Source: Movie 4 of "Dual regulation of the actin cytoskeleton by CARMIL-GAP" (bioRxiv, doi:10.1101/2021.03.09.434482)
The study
CARMIL proteins are scaffolds that bind Capping Protein, which caps the fast-growing ends of actin filaments. CARMIL-GAP also carries a GAP domain for Rho-related GTPases. The authors knocked the gene out in Dictyostelium strain AX3, put back normal or mutant versions, and tested actin-dependent behaviours.

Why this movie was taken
It is one of a set of streaming assays comparing wild-type, knockout and rescued cells. Starvation starts a developmental programme in which Dictyostelium amoebae signal with and respond to extracellular cAMP. Here the cells are knockout line M1, with no rescue construct. Single greyscale panel of a cell population at low magnification; no fluorescent marker is mentioned and the imaging mode is not stated. The printed clock runs from 00:00 to 16:56, read as hours:minutes. The legend says one image every 10 min for 17 h, but 350 frames over this clock means about 2.9 min per frame; trust the clock. No scale bar is visible in the frames supplied.

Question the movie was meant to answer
How does the arrangement of starved cells lacking CARMIL-GAP change, if at all, over about 17 h, and when?

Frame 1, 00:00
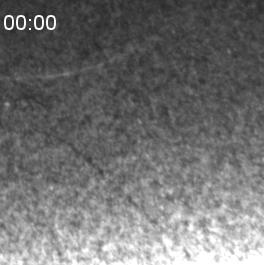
The population is a lawn of starved Dictyostelium amoebae still spread out as individuals, with no streams, territories or mounds. It appears as a fine, even mottling across the field; single cells are not resolved. The few thin lines are isolated and unbranched, probably marks in the substrate rather than files of cells, and the strong brightness gradient looks like uneven lighting, so it should not be read as cell density.

In wild-type Dictyostelium, starvation switches on genes for cAMP signalling: the adenylyl cyclase ACA makes cAMP, the receptor cAR1 detects it, and secreted phosphodiesterase clears it between pulses. Over several hours, cells begin to relay cAMP in waves. Each cell polarises, pushes out an actin-rich front towards the source, contracts its rear through myosin II, and adheres head-to-tail to its neighbours, so that scattered cells merge into branching streams that feed mounds.

These M1 cells lack CARMIL-GAP, and so lack both its Capping Protein-binding scaffold and its brake on a Rho-family GTPase. Losing it could disturb actin assembly at the front, and with it motility, chemotaxis or adhesion. The movie tests whether, and when, this lawn gathers. A delay alone would not say which step is at fault, and judging one requires the wild-type and rescue movies.

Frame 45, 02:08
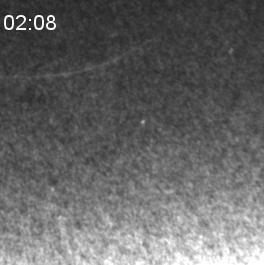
The M1 cells remain a dispersed lawn at 02:08, with no streams, territories or mounds. What changes is mainly in the first 45 min or so: the coarse mottling evens out and a thin dark line fades away, while the pale curved line stays put. The cells are probably settling, spreading and wandering at random, which would even out small clumps and gaps, although a drift in focus or lighting could also soften the mottling. I would therefore correct the first note: the pale line still fits a mark in the substrate, but the dark one may have been a narrow gap in the lawn that cells filled.

This quiet period is not evidence of a defect. Wild-type cells also typically need several hours of starvation to build up ACA, cAR1 and adhesion proteins before they stream. Early cAMP pulses may already be passing between cells, but this movie shows no clear, repeated travelling bands that would reveal them.

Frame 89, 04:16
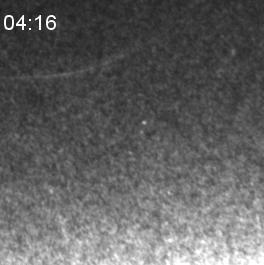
The M1 cells still have not begun to gather at 04:16: the lawn keeps its even, fine texture, with no streams, clearings or mounds. The mottling is a real pattern of cells rather than image noise, because it largely persists from one frame to the next and then fades gradually over about an hour, as expected if the cells shuffle slowly among their neighbours. Single cells are not resolved, so the movie cannot show whether their motility is normal.

The lack of visible gathering does not mean the cells are inactive. In wild-type Dictyostelium, this is about when early cAMP pulses drive higher expression of cAR1, ACA and the adhesion protein csA, a build-up that comes before visible streaming. When cells relay cAMP they change shape together, so the lawn brightens and dims in faint bands. No such bands can be detected in M1 yet, whereas the matched wild-type lawn already shows them by about 3 h and has become visibly grainier by 4 h. M1 therefore seems to be lagging in synchronised signalling, or in the shape response that reveals it. Four hours without streams is not itself a defect, since the wild type has none at this time either.

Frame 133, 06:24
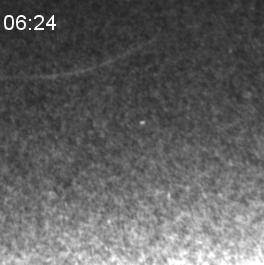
The M1 cells are still a dispersed lawn at 06:24. Between 04:16 and now their fine mottling keeps reshuffling without visibly coarsening, aligning into files or opening clearings. The pale curved line stays visible and in place, so a large drift or loss of focus is unlikely to be hiding streams.

The absence of streams is now informative. In the matched wild-type movie, cells line up radially around a centre from about 05:16 to 05:46 and form streams by 06:00, so M1 is already behind, provided the two clocks started at the same point in starvation.

The lag seems to begin before streaming. Faint bands of synchronised brightening and dimming, a usual proxy for cAMP waves because cells change shape as each wave passes (PMC4938087), appear in the wild type by about 3 h. In M1 they are undetectable for most of this interval and only just begin to rise above the background after about 06:00. The cells are therefore probably slow to build up ACA and cAR1, or slow to respond together. Whether directed movement and head-to-tail adhesion are also faulty cannot yet be judged.

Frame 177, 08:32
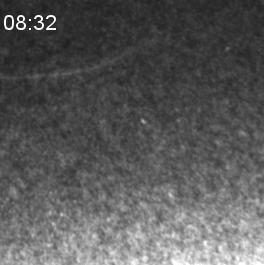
The M1 cells have begun to pulse together, although they still have not gathered at 08:32. From about 06:30, broad patches of the lawn brighten and dim by roughly 2%, alternating almost frame by frame, with an apparent period near 6 min. The pulsing is hard to see by eye against the mottling, but it strengthens steadily and becomes coherent over much larger areas by 08:00. Nothing like it is present in the first hours, so lighting is an unlikely cause. It most likely reports cells changing shape in step with relayed cAMP (in other work such density waves stand in for cAMP waves, PMC4938087). Travel direction cannot be read at this sampling.

The wild type shows comparable pulsing by about 3 h and streams about 3 h later. M1 therefore starts signalling late rather than not at all.

The cells have not yet turned these pulses into gathering. The mottling coarsens only slightly, files and cleared ground are absent, and the small persistent bright spots draw in no visible ring of neighbours. One possible reason lies in the lost GAP activity: Dictyostelium's Rho-family GTPases are mostly Rac-like, and without this brake a Rac could stay active too long or too widely, so that protrusions are poorly focused on the cAMP source.

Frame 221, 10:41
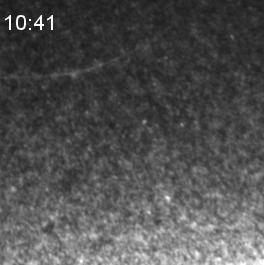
The M1 cells keep pulsing together and are starting to lose their even spacing, although they have no streams or mounds by 10:41. Broad bands of brightening and dimming, now about 3%, span much of the lawn, with a timing that shifts smoothly from place to place, as in travelling waves. Their apparent period is about 7 to 8 min, but at one image per 2.9 min neither true period nor direction is certain. The cells are thus probably relaying cAMP over long distances, yet the relay organises no aggregation territory around a visible centre.

Coarsening is gradual. It creeps up through the earlier part of the interval and accelerates from about 09:30, with small clumps and short curved strands set against darker gaps, some of which persist. The strands share no direction and lead to no centre. The field dims because the ground between cells darkens, while the brightest spots hold much of their brightness, so the dimming probably belongs to the gathering itself; the wild-type field dims even more as its streams condense.

The pale line becomes beaded and its far end fades, so I would soften my earlier reading: cells may be collecting along a substrate mark, or the line may partly consist of cells.

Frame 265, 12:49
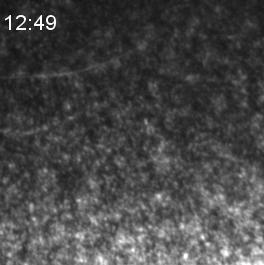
The M1 cells are now gathering into loose local clumps, which strengthens the earlier suspicion that their even spacing was breaking down. The change is gradual: the lawn coarsens slightly to about 11:24, then from 11:45 to 12:05 onward brighter patches several times the grain size stand out against widening darker gaps, which grow from about 2% to nearly 10% of the field. The pattern itself enlarges and the pale line stays sharp, so neither dimming nor a focus change explains it.

The clumps are unstable. One near the right edge is distinct at 12:05 and 12:28 but has dispersed or moved by 12:49. The bands of synchronised brightening and dimming still cross the lawn, so relay is probably continuing, but they bend and change orientation and no centre holds the cells. Cells are probably sticking together and exchanging neighbours while responding poorly to these signals. No branching streams converge on a mound.

A second curved line emerges at the left by 12:49, roughly parallel to the first, whose far end is visible again. Cells may be lining up there, or thinning of the lawn may be exposing a substrate mark, so neither line is good evidence of streaming.

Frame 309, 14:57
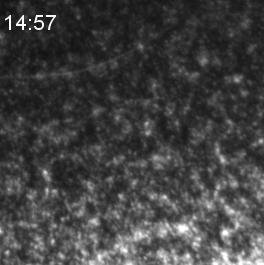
The M1 cells are now forming short strands and lasting clumps. Between about 13:33 and 14:13, cells toward the lower right line up into strands, some meeting at branch points, while a broad, dense arc gathers to their left; darker gaps more than double, from about 10% of the field at 12:49 to 22% at 14:57. Several strands and bright knots then hold their place to 14:57, unlike the earlier short-lived clumps, although one strand breaks up.

These are not streams in the wild-type sense. The matched wild type organises long, strongly aligned files around a centre by about 6 h, whereas alignment in M1 stays close to what the same texture would show by chance, and no mound dominates. Cell adhesion and local gathering are enough to explain the strands; flow along them is not resolved.

The synchronised pulsing goes on, but its bands now break into smaller patches rather than sweeping the field. A weak or delayed signal therefore may not be the whole problem: cells have pulsed together for about 8 h without streaming, so the step from cAMP wave to persistent directed movement is probably impaired too.

The second curved line fades by 13:53, so it was more likely a transient row of cells or an optical effect than a newly exposed substrate mark.

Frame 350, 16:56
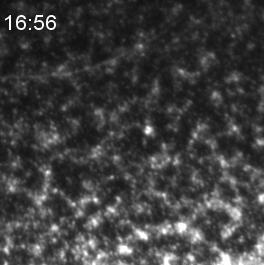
The M1 cells are condensing into an open network of clumps and short strands, and by 16:56 they still have no large mound fed by long streams. Gaps widen steadily to about a third of the field. Toward the lower right, a strand thickens from about 15:38 and becomes part of a curved band around a cleared patch. Near the centre, a loose pair of spots becomes a compact knot by 15:17 and is brighter still at the end, probably a small aggregate holding its cells.

Cell adhesion and local recruitment therefore seem to be strengthening. The strands bend around gaps rather than lengthening toward a shared centre, and their alignment is no greater than chance, so adhesion with short-range attraction could build this mesh. Patches of lawn still brighten and dim in step, which suggests that cAMP relay continues to the end without organising a territory.

Overall, M1 begins pulsing together at about 6.5 h, clumps loosely by about 12 h, forms strands near 14 h and ends with small aggregates. The matched wild type pulses by about 3 h and streams by about 6 h, and cells rescued with CARMIL-GAP stream by about 7 h, so the lost protein is the likely cause. M1 is both late and unable to stream within 17 h; the affected molecular step remains unknown.

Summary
Starved Dictyostelium normally gather by relaying cAMP pulses: cells polarise toward the source, crawl by actin-driven protrusion and adhere head-to-tail into streams that feed mounds. CARMIL-GAP could affect this through Capping Protein and a Rho-family GTPase, probably a Rac. Here the knockout M1 cells stayed a finely mottled, dispersed lawn for more than 9 h, but not a silent one. From about 06:30 broad patches of the lawn brightened and dimmed together by 2 to 4%, and this pulsing continued to the end. It most likely reports cells changing shape as cAMP waves pass, as such density waves do elsewhere (PMC4938087). The lawn coarsened gradually, faster from about 09:30. Loose, unstable clumps formed by about 12:05, and lasting clumps and short strands by about 14:13. By 16:56 the cells had condensed into an open mesh with gaps over a third of the field and a compact knot near the centre, but no dominant mound or converging streams. M1 thus appears to signal late and then to convert signalling poorly into directed gathering. Single-cell motility, cAMP itself and flow along strands were not resolved.

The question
The movie answers this well when set beside its companions. M1's lawn is still even at 00:00, 04:16 and 08:32, clumped with darker gaps at 12:49, and a coarse mesh at 16:56. Coarsening has no sharp onset. The dimming that accompanies it is mainly the ground between cells darkening, and the wild-type field dims more as its streams condense. In the wild-type movie, synchronised pulsing is detectable by about 3 h and streams converge by about 6 h; M1 cells given back CARMIL-GAP stream by about 7 h. M1 makes only small aggregates and no streams within 17 h, with strand alignment close to chance. The rescue ties the defect to the missing protein, although equal density and starvation time are assumed and this is one field per line. Cells rescued with the GAP-mutant version also fail to stream, whereas those with the Capping Protein-binding mutant stream late, by about 13 h, which suggests that the GAP activity matters more.

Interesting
1. M1 cells pulse together for about 10 h without streaming, whereas the wild type streams about 3 h after its pulses appear. The relay seems to work while its output, persistent movement toward the source, fails. High confidence in the pulsing, moderate in cAMP as its cause. Test: image a cAMP reporter such as Flamindo2 together with sparse labelled cells, and measure chemotaxis to applied cAMP waves.

2. The apparent pulse period lengthens from about 6 min near 7 h to 12 to 15 min late. If real, this is opposite to the normal shortening from about 8 to 2-3 min (PMC6478855), and actin inhibition does lengthen cAMP wave period (PMC4938087). But one image per 2.9 min cannot separate it from a shortening to under 4 min. Low confidence in the direction of change. Test: film at 20 to 30 s per frame.

3. A small bright spot near the centre, present from the first hour, stays almost in place for about 15 h and then merges with a second spot into the brightest knot. An early clump or particle may have seeded that aggregate. Moderate confidence in the continuity, low in the cause. Test: track labelled cells around many such spots and compare with random sites.

